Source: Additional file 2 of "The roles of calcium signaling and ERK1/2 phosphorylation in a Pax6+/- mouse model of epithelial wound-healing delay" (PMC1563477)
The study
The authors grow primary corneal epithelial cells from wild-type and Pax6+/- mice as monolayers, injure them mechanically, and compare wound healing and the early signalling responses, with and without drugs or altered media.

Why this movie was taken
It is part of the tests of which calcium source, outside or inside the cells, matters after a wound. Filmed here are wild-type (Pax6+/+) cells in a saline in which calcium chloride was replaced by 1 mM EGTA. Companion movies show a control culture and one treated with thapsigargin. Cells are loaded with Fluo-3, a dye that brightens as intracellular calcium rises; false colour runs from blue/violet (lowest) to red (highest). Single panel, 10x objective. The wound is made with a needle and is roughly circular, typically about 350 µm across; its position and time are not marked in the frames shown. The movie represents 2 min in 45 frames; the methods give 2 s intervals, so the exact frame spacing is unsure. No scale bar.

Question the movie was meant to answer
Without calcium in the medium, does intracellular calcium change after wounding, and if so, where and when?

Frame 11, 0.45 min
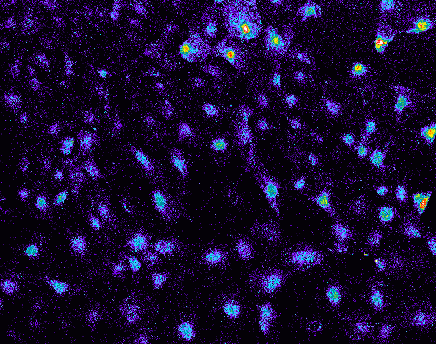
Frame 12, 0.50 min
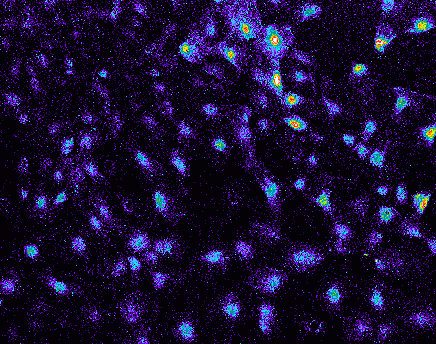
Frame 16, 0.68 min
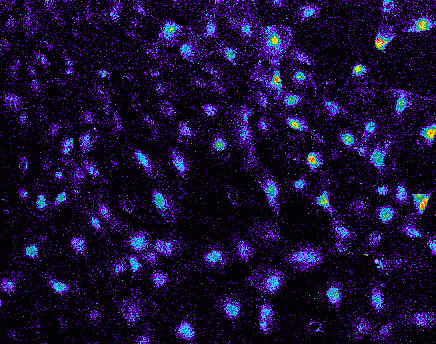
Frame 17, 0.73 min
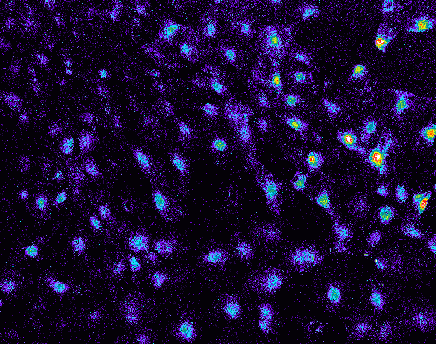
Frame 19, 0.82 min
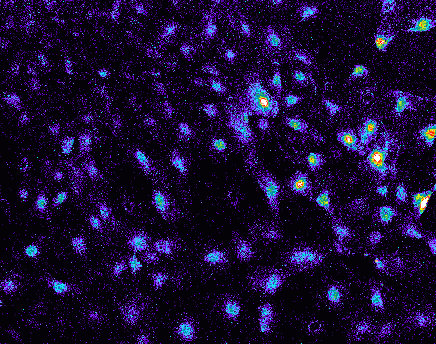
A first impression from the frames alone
The calcium wave is ordered by distance from the first-firing cluster, not from the wound. Seen: the first strong responses are in cells set back from the left of the gap (0.36-0.45 min). Later onsets fall in a broad sequence running away from that cluster: chain 0.50, cell below the chain 0.68, bright pair 0.73, far right 0.82-1.05, lower right 1.18-1.36 min. The upper far-right bright cell looks no farther from the gap than the cluster, yet fires about 30 s later. Established: a messenger diffusing from a wound should give onset times that rise with distance from the wound edge. Inference: without the calcium-fed edge flare, the wave may start at a separate initiator site and travel regeneratively around the wound. Few cells respond, and the exact injured area is unmarked, so this is a strong hint only.

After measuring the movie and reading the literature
Lopsided calcium wave beside a half-seen wound
In one wound made without outside calcium, 30 corneal cells light up in turn from the upper left round to the lower right, but most of the wound probably lies outside the picture and the calcium-containing control also leads on its left side (by less), so the movie does not show that the wave began anywhere other than at the wound.

What cannot be tested comes first: the needle track and most of the wound edge are not in view, and there is only one calcium-free wound. No reading of where this wave began can be proved here.

The sequence itself is real. I inverted the false colour and timed thirty responding cells. Two near the top rise at frame 8.5; a chain follows at 11, the bright pair at 16, the far right at 19-20, the lower right at 27-29. Cells step up within a frame or two and recover.

Does it run from that cluster and not from the wound? Distance from the first cell orders 335 of 386 cell pairs correctly; distance from the seven visibly damaged cells orders 317. The cluster is nominally ahead (R2 0.70 against 0.65), but the difference cannot be told from zero, and both together do best. An outline drawn round the visible corner does much worse (0.38), and 70% of the circular wounds I allowed also fit worse than the cluster, although the best reach 0.78.

The strongest counter-evidence is a source left free to lie anywhere. In the control, where the wound is visible, all 300 bootstraps put it inside the wound, so the method works. In the calcium-free movie 97% put it above the picture. The authors mark the wound in that corner, and a 350 um wound would be about 310 pixels wide by the scale bar, so it should extend off frame. That is inference: an unseen initiator above the frame would look the same. Two cells beside the cluster wait ten frames, and one 169 pixels away fires almost at once.

The wave is lopsided. Among pairs matched for distance to damage, the left cell leads in 23 of 25, by a median of 6.0 frames. The control also leads on the left, in 165 of 184 pairs, but by only 2.2 frames. So lopsidedness does not need calcium removal; whether removal enlarges it cannot be judged from one wound each. Thapsigargin stops the wave, so it is no test.

The paper reports the silent edge and slower wave, and describes spread from the wound edge, averaged by row. Store-fed waves without external calcium in mouse corneal cells, ATP and gap-junction spread and relay are in print.

I favour an unevenly spreading, wound-driven wave seen through a cropped window (about 0.65). Cause of the unevenness is untested. A true visible initiator cluster keeps about 0.12. Several whole wounds in frame, with needle path and flow recorded, would decide it.

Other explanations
1) Separate initiator cluster, or an unseen initiator above the frame, with regenerative relay round the wound. For: rho 0.83, 335 of 386 pairs; amplitude does not fall significantly with distance (rho -0.22, p 0.25); larger left lead than in control. Against: late cells beside the cluster, one early cell far away, off-frame source fits better, control lopsided too. Relay itself is untested: linear and square-root spread fit alike (R2 0.70, 0.69). About 0.15.
2) Messenger swept by fluid moved by the needle (plane wave R2 0.76 at 9.9 px/frame). Cannot be separated from an off-frame wound; no flow tracer. About 0.12.
3) Purely radial release from the visible corner alone: polygon R2 0.38, strong dependence on angle. About 0.05.
4) Focus, drift, bleaching or display artefact: only frame 5 is out of focus; single cells step up against stable neighbours and recover. About 0.03.

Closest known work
Nearest: PMC1563477 (opened, passages): same movie; silent edge and slow distal wave reported. Left as new: only the direction of spread in this one wound, left-first by a median of 6 frames, which the control shares at 2.2 frames.
PMC3963930 (opened, passages): keratinocyte waves by ATP diffusion plus IP3 through gap junctions, finite range; its rings need external calcium, unlike this band.
PMC11023258 (opened, passages): calcium waves in cultured mouse corneal epithelial cells persist without external calcium and depend on stores; laser damage to single cells; apyrase has no effect there; no ordering analysis in what I read.
PMC9117764 (opened, passages): clusters of neighbouring corneal cells with linked calcium events; much slower timescale.
PMC12153901 (opened, passages): review; regenerative relay by downstream cells is a recognised mode.
PMC2857883 (opened, passages): bystander cells release ATP (title and abstract); passages showed no directional analysis.
PMC5640625 (abstract only): astrocytes, gap junctions near and ATP far.

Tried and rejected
Hand-drawn EGTA wound polygon (R2 0.38; arbitrary outline), replaced by leaking or lost cells. Free point-source search with bootstrap, checked on the control. Circular wounds R 90-260 px. 25% onset (same ranking). Dropping the out-of-order cell raises the cluster fit to 0.75, depth from top to 0.79. Linear against square-root spread cannot tell relay from diffusion. My earlier wording 'equally lopsided' was dropped after the matched-pair count. Displaced corner cells and peaks under 35 units were excluded. Neighbouring cells are not independent, so p values and intervals are optimistic.

